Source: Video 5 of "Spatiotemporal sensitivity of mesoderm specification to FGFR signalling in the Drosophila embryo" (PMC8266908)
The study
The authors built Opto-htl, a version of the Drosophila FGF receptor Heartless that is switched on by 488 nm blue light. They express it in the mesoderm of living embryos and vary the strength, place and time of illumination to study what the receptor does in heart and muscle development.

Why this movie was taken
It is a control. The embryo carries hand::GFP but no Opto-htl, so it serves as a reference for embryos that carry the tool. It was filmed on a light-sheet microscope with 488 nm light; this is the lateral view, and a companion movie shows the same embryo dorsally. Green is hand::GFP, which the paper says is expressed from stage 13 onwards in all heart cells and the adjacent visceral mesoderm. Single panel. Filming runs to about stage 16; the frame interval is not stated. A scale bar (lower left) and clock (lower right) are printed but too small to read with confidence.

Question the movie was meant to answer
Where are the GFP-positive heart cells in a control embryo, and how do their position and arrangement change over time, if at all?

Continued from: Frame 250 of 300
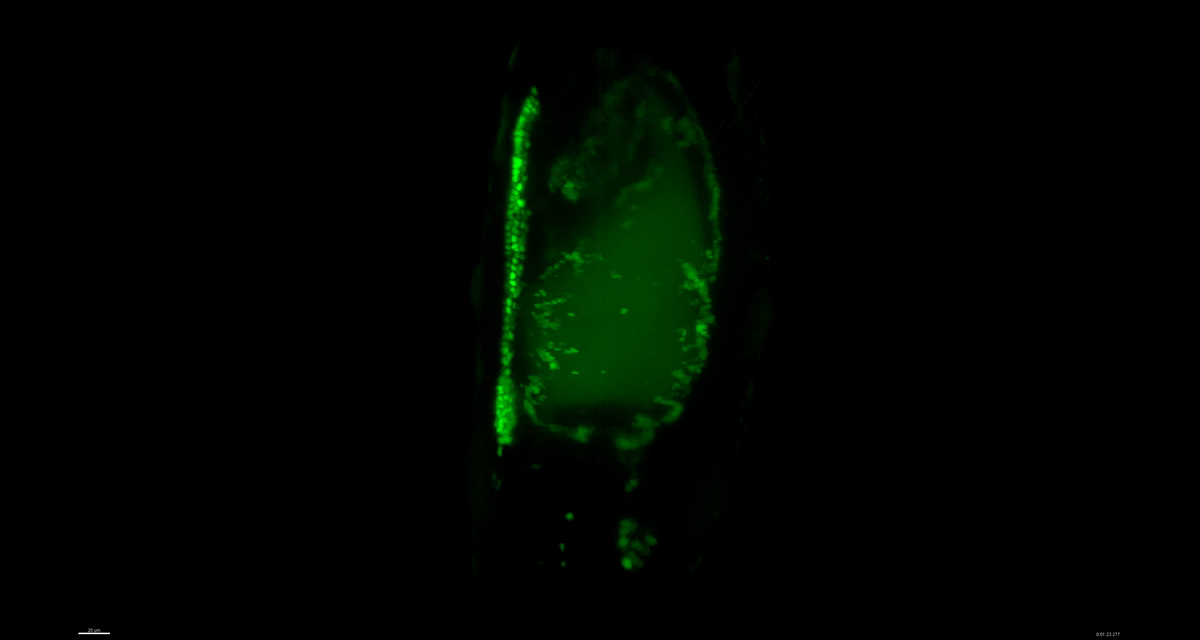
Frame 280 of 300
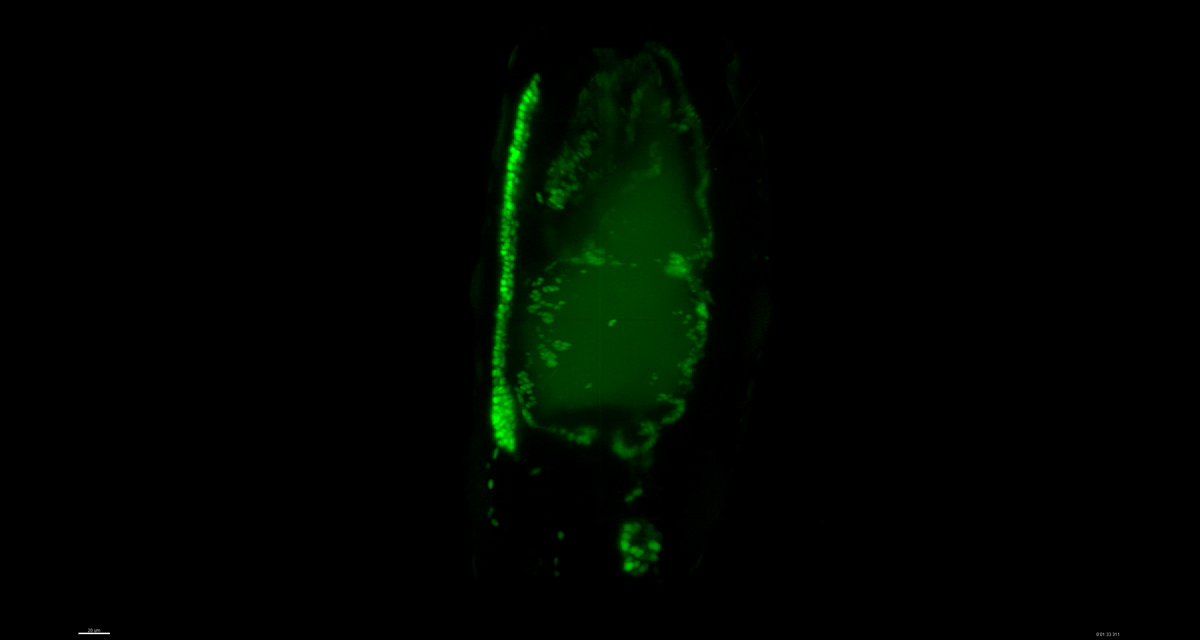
The midgut is now constricting, as the earlier bends suggested, which fits late stage 15 to 16. A ventral cluster of visceral mesoderm condenses and moves inward, indenting the rim, and shifts about 11 µm posteriorly until it faces a dorsal cluster that stays at nearly the same level along the gut. Both move inward by similar amounts, so they go from about 80 to 55 µm apart. A sparse line of cells crosses the yolk's near surface toward the notch, probably part of the same ring of gut muscle; yolk remains continuous beneath it. In other work, the middle constriction forms first and depends on Ubx and Wingless signalling in visceral mesoderm (PMC9275821, PMC11977022); this is probably that one. The yolk is displaced passively.

The heart looks more compact and even, but it is still moving: the mid-trunk row advances another 5 µm dorsally, and the strand lengthens from about 220 to 238 µm, mostly at its posterior end. The rows overlap in this view, so neither closure nor a lumen is shown. The anterior swelling, probably lymph gland beside the aorta, fills in, and sparse cells become clearer ahead of it. The deep cluster near the head opens into a ring, strengthening the garland nephrocyte reading, since those cells encircle the foregut.

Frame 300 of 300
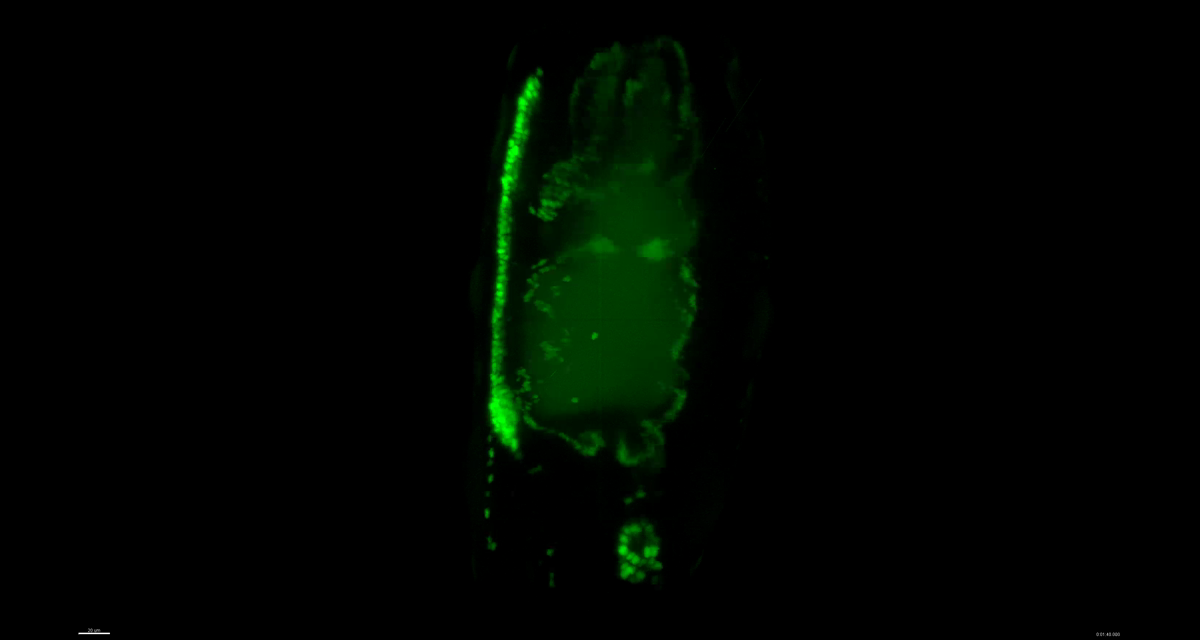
The midgut's central constriction is tightening, probably as visceral muscle draws the wall inward at about stage 16. The ventral visceral mesoderm cluster moves about 16 µm in from the rim toward its dorsal partner, which moves much less, until the two face each other about 35 µm apart. The thin near-surface line between them fades early, while a yolk connection remains through the gap. The posterior lobe shortens and rounds, and the dorsal visceral patch beside it compacts and shifts forward, perhaps beginning a second constriction. Curled cells at the midgut's anterior end become rounder; gastric caeca or the proventriculus are candidates.

The heart row still creeps dorsally by about 3 µm at mid-trunk and appears to keep its cell order, while the sparse file ahead of the lymph gland reaches slightly farther toward the head. In this control, then, scattered precursors assembled into a row, moved dorsally and came to lie in one narrow strand under blue light without Opto-htl. Its lumen and contractions are not resolved, and the side view cannot show whether the rows have fully met.

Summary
Heart precursors of each side normally form a row that migrates to the dorsal midline, where the two rows make a tube. Times are frame numbers because the printed clock, which ends near 1 min 40 s, follows playback rather than development. Early on (frames 1–46), germ-band retraction and the extending gut probably rearranged the yolk and the presumed visceral mesoderm, and no heart row was recognisable. By frames 73–112, heart precursors became visible behind the yolk and then near its anterior end. By frame 151 mid-trunk cells linked them into a gapped row, which was nearly continuous by 187. Faint cells of a second posterior file, probably the opposite row, appeared by 187 and drew alongside by 223. From 250 to 300 the heart looked like one compact strand from the side, its anterior swelling probably including lymph gland, but it was still moving slowly dorsally. Meanwhile the visceral mesoderm spread around the yolk-filled midgut, which constricted between frames 250 and 300, fitting late stage 15 to 16. Native Heartless presumably supported this development, but the movie does not test its role.

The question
Partly answered. Position and arrangement do change. GFP-positive heart cells first appear as separate groups at the posterior and anterior ends of the dorsal flank (frames 73–112). They become a mostly single-file row over the yolk (151), then a nearly continuous row nearer the dorsal edge (187). Parallel posterior files follow (223), then a dense strand (250–300). At mid-trunk the row moves about 25 µm dorsally from 151 to 300, including some 8 µm after 250. Cells appear to keep their order, but that does not separate transport from collective migration; other work finds that cardioblasts migrate independently of the closing epidermis (PMC11698496). The side view does not show midline contact, the lumen or exact cell numbers. The companion dorsal movie does show both rows: they join first at the two tips, and the posterior half closes last, still about 20 µm apart when the first midgut constriction appears. The two movies are not frame-matched, so this comparison rests on gut shape.

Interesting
First, the ends of the heart row become visible before its middle (frames 73–151). Yolk glow could mask mid-trunk cells here, but the companion dorsal view, where the rows lie beside the yolk, also shows posterior cells brightening first and the middle lagging. Confidence in a real difference is moderate; staining for Hand or Tinman in fixed, staged embryos would test it.

Second, a deep cluster near the head, faint by frame 170, brightens and opens into a ring by 300. It is probably garland nephrocytes around the foregut, which hand reporters are known to mark (PMC1891290), so not every GFP-positive cell here is heart or gut. Confidence is high; co-staining for a nephrocyte marker such as Sns or Kirre would confirm it.

Third, the midgut constricts in two phases. Dorsal and ventral visceral clusters first move inward by similar amounts (250–280), then the ventral one moves about four times as far as the dorsal one (280–300). Confidence is high for constriction and low for the late asymmetry, because viewing depth could bias it. Three-dimensional tracking with a membrane marker would test the asymmetry, and Ubx or wg mutants would show whether the clustering needs the known midgut patterning signals.

